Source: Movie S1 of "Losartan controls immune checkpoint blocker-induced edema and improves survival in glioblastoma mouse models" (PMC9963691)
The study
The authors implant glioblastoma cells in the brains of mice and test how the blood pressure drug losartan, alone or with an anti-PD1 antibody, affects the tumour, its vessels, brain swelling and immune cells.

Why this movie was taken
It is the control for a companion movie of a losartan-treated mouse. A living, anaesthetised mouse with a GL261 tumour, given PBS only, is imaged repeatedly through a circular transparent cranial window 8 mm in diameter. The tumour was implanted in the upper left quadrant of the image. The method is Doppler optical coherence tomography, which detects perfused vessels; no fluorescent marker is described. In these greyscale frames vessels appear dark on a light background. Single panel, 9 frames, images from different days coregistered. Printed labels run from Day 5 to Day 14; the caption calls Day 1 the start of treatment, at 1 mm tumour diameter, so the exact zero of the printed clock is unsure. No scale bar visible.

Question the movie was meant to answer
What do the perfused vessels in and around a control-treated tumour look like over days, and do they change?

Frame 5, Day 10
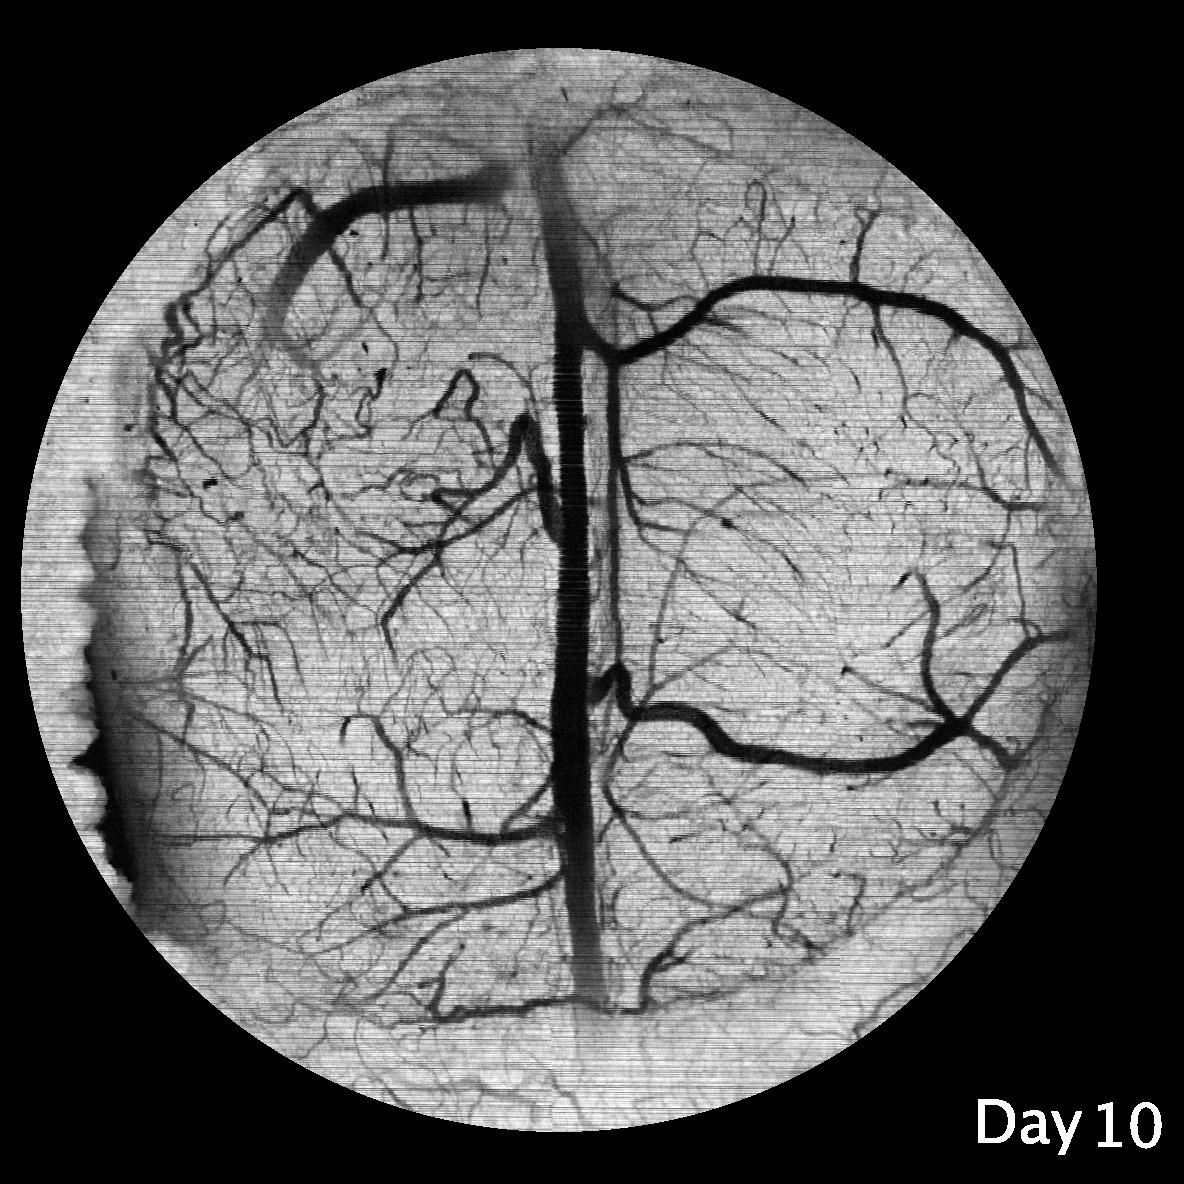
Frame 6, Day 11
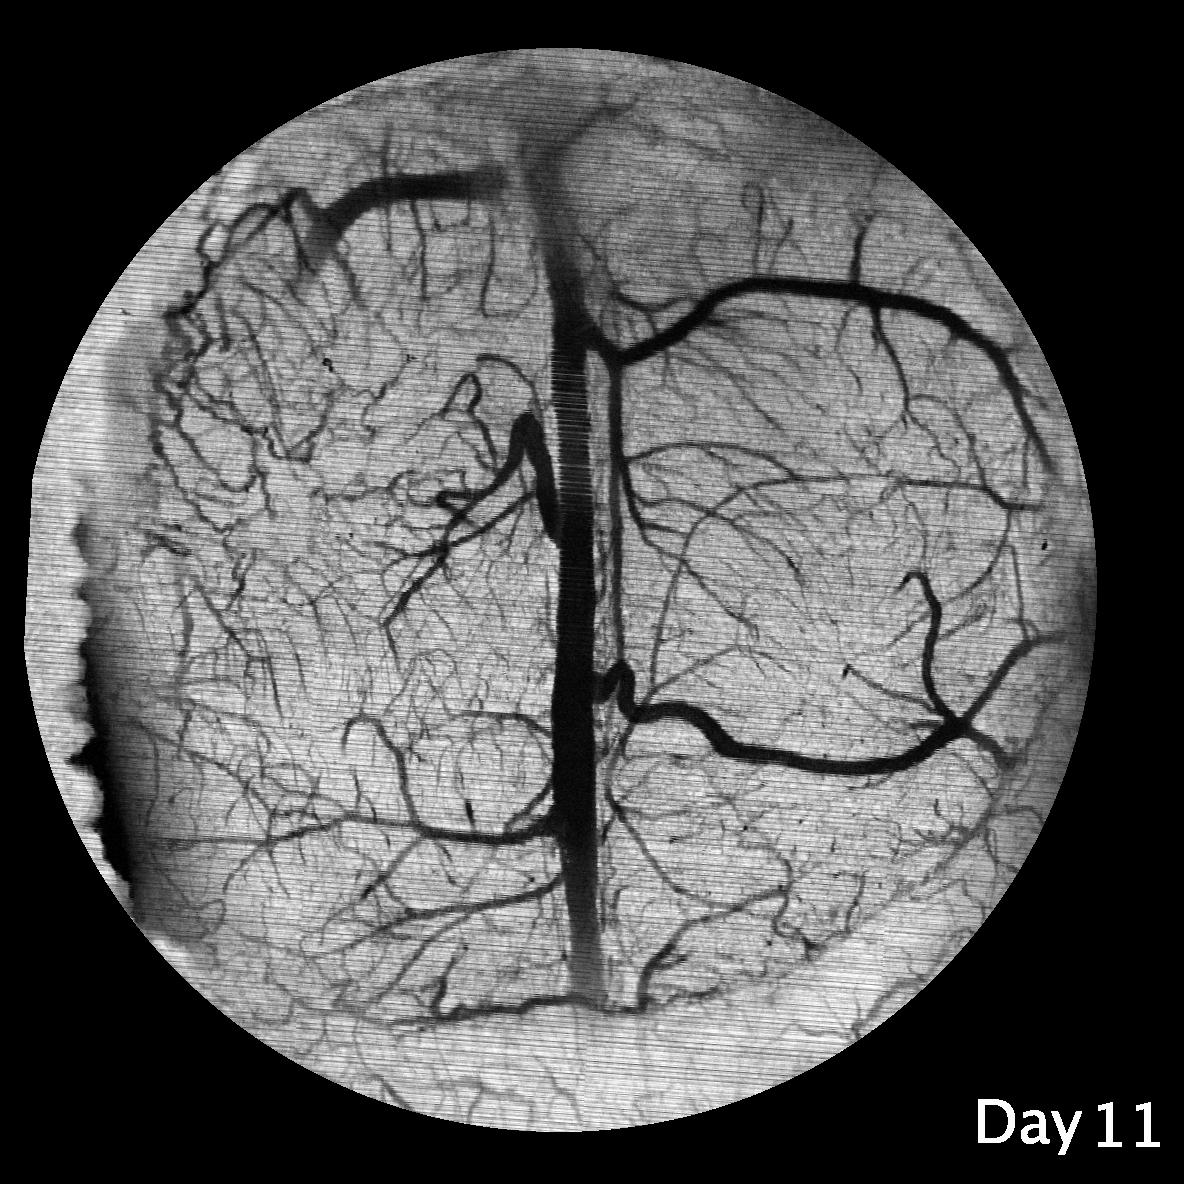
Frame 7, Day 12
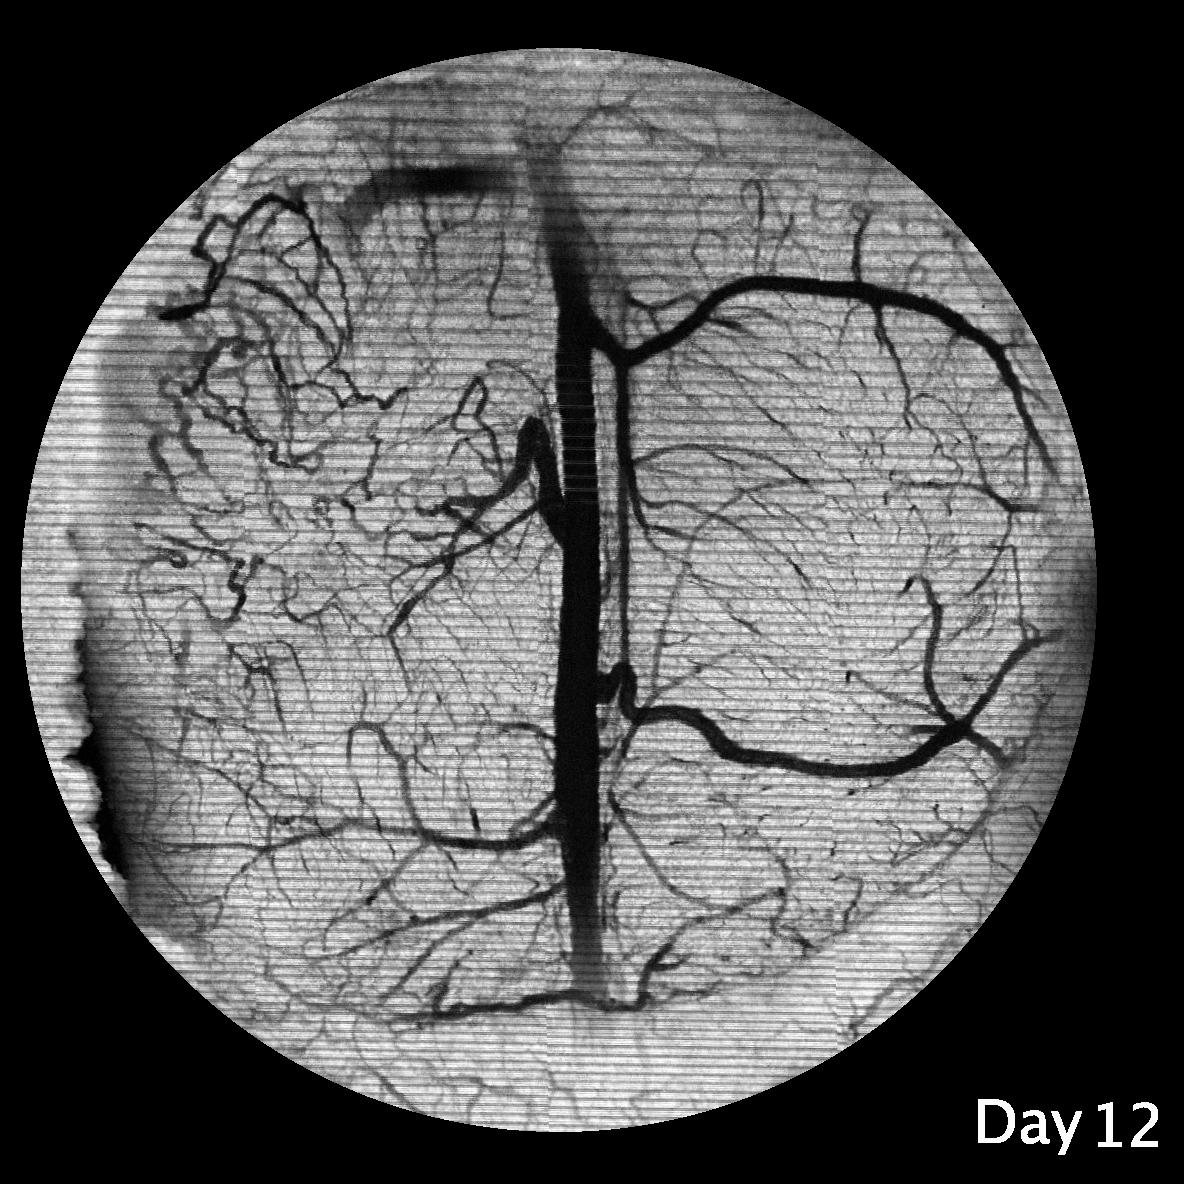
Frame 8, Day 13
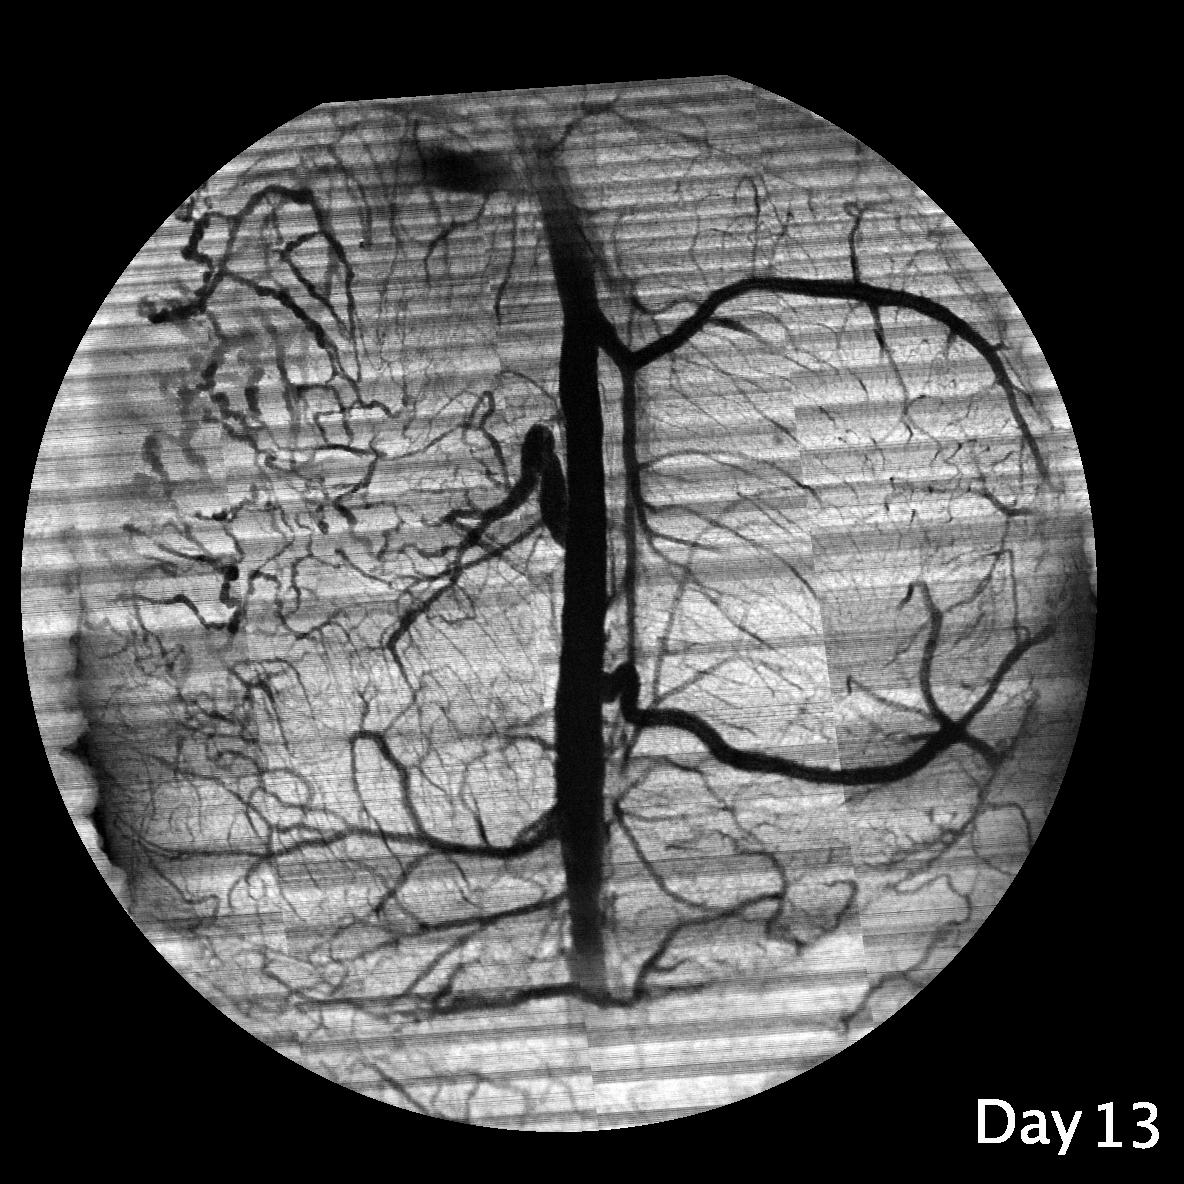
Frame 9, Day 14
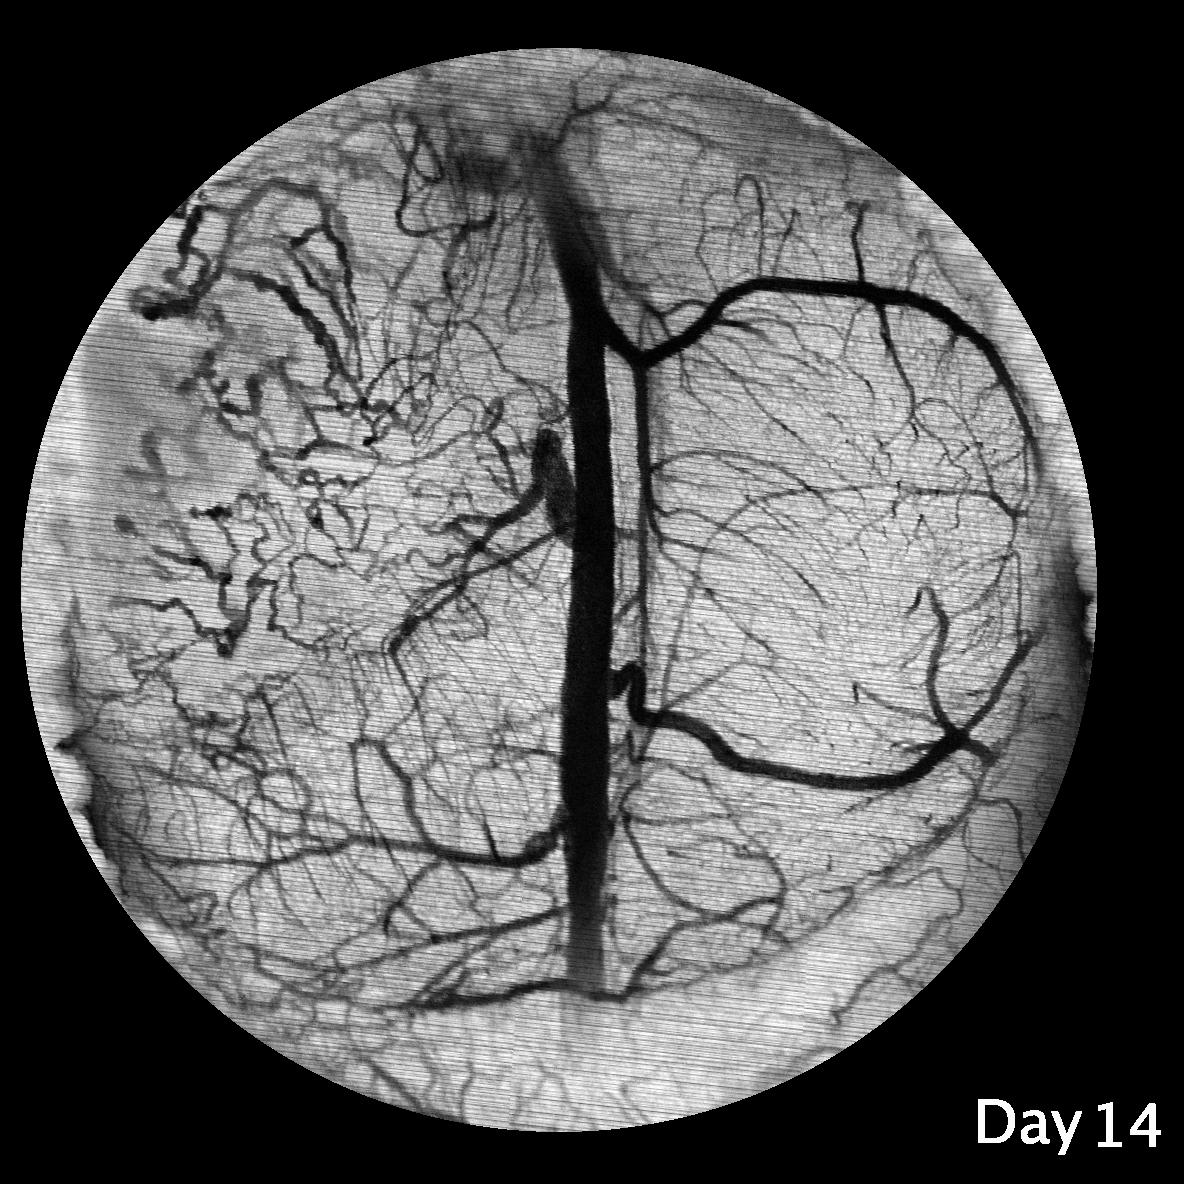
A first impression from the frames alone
The bridging vein distends over days, then its outlet pales while the sinus stays strong. Seen: the vein widens from Day 10, the limb before the sinus bulges on Day 13, and on Day 14 it remains wide but becomes pale and speckled. Opposite veins hold their calibre. Inference: this looks like an overloaded collateral outlet followed by slowed flow behind a hindered junction, which would raise upstream pressure and could worsen oedema. The large vein also paled before disappearing, so this may be an early sign of a second outlet failing.

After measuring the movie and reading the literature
Tumour-side vein widens; its paling is unexplained
In one untreated mouse, a vein draining the brain beside a growing tumour becomes about one and a half times wider as the tumour pushes it against the main midline vein, but its slight paling on the last day does not show by itself that its flow is failing.

What cannot be tested comes first. These are flat projections without depth, speed or pressure, so a hindered junction can be neither shown nor excluded, and everything below concerns one vein in one control mouse.

The widening is seen. A hairpin vein on the tumour side enters the superior sagittal sinus. Its outlet limb is about 16-18 px wide on Day 5, 19-22 px on Days 8-12 and about 27-28 px on Days 13-14. The last two values are the weakest, because the limb then touches the sinus and has no clean right edge (0 of 60 rows). The rise is therefore about 1.5-1.8-fold, mostly in the last step. Four of four other veins show no trend, but the sinus is also wider on Days 13-14. Over the same days the sinus bows away from the tumour by about 34 px, the vein folds against it, and the frontal vein fades from its lateral end. Extra drainage through the surviving vein fits, but is inferred.

The paling is seen on one of nine days. Contrast falls from 0.93 to 0.85 while the sinus holds. The gap to the sinus, 0.107, is the largest of the series, with 0.063-0.075 in the upper limb on Days 5, 6 and 9. That favours the first reader. Against a failing outlet, the limb before the hairpin pales equally, no narrowing is visible, and the vein was at its darkest one day earlier when already wide.

Movie S2 has no paling or clear widening at the outlet, although the vein there is also displaced. Its middle part fades and returns twice, so paling is not necessarily lasting failure. Its cause is open: on Days 12-14 no complete bypass is visible, but by Days 18-20 a connecting vessel darkens, so rerouted blood is possible. On Days 11 and 20 several vessels darken together, which also suggests a change in acquisition.

The paper does not describe this vein in the text, Fig. 3 or the movie captions. Vein dilation beside a growing glioma is known in rats, with the same idea of raised venous outflow, but bridging veins changed little early on (PMC7960033). What remains new is a single daily series at the sinus entry in GL261.

Verdict: widening confirmed, paling real but ambiguous, failing outlet about 20% likely. Depth-resolved velocity and vein depth from the stored tomograms of Days 12-14 would decide.

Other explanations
(1) Hindered junction, slowed flow, raised upstream pressure: about 20%. For: distension, contact with a displaced sinus, largest sinus-outlet gap on Day 14. Against: 1 of 9 days, both limbs pale, darkest lumen on Day 13 when already wide, no visible narrowing. Untested: speed, pressure, later days. (2) Projection effect only: the vein is flattened or tilted, so apparent width overstates calibre, with no added drainage: about 20%. For: folding, touching sinus, groove edges. Against: the lateral limb also widens. Untested: depth. (3) Acquisition or display change explaining both: about 5%. For: the sinus is wider on Days 13-14, and in S2 several vessels are unusually dark together on Days 11 and 20. Against: right-hand veins and sinus keep their contrast on Day 14. Lower speed in a wider lumen at unchanged flow is counted within the best explanation as one cause of paling; against it alone, Day 13 was equally wide and dark.

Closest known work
Nearest opened: PMC7960033, U87MG in rats under a cranial window. Same: cortical veins widen 1.41-fold at week 1 and 2.14-fold at week 2, venous anastomoses 3.37- and 4.46-fold, explained by more venous outflow and opening of existing connections. Different: human cells in rats, no OCT; bridging veins to the sagittal sinus changed only slightly in the early phase. Left as new: one daily series of a tumour-side vein widening at its entry to the sinus while being displaced, in GL261, with a mild late paling of unknown cause. Abstract only: PMC12773780, compressive stress from glioblastoma reduces cerebral blood flow; PMC9338310, bridging cortical veins dilated in childhood hydrocephalus. Searches on draining veins, OCT signal loss, laser speckle and vein compression found no match; several known leads were not retrievable, so absence in print is not shown.

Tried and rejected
Width of 41 px on Days 13-14 rejected: it ran into the sinus. Day 6 width of 28.4 px rejected: crossing vessel. Lateral-limb grey of 104 on Day 14 rejected: line off the vessel. My first statement that the vein 'roughly doubles' was withdrawn after clean-edge widths. My statement that earlier days were about as pale was narrowed: relative to the sinus, Day 14 is the largest gap. My statement that a vein dark on both sides of a pale part is hard to explain by lost flow was withdrawn as too strong, because a bypass appears late in S2. Regional paling of two small neighbours was tested and not supported: 0.67 to 0.69 and 0.70 to 0.65. Proximal S2 widths not used, branches interfere.

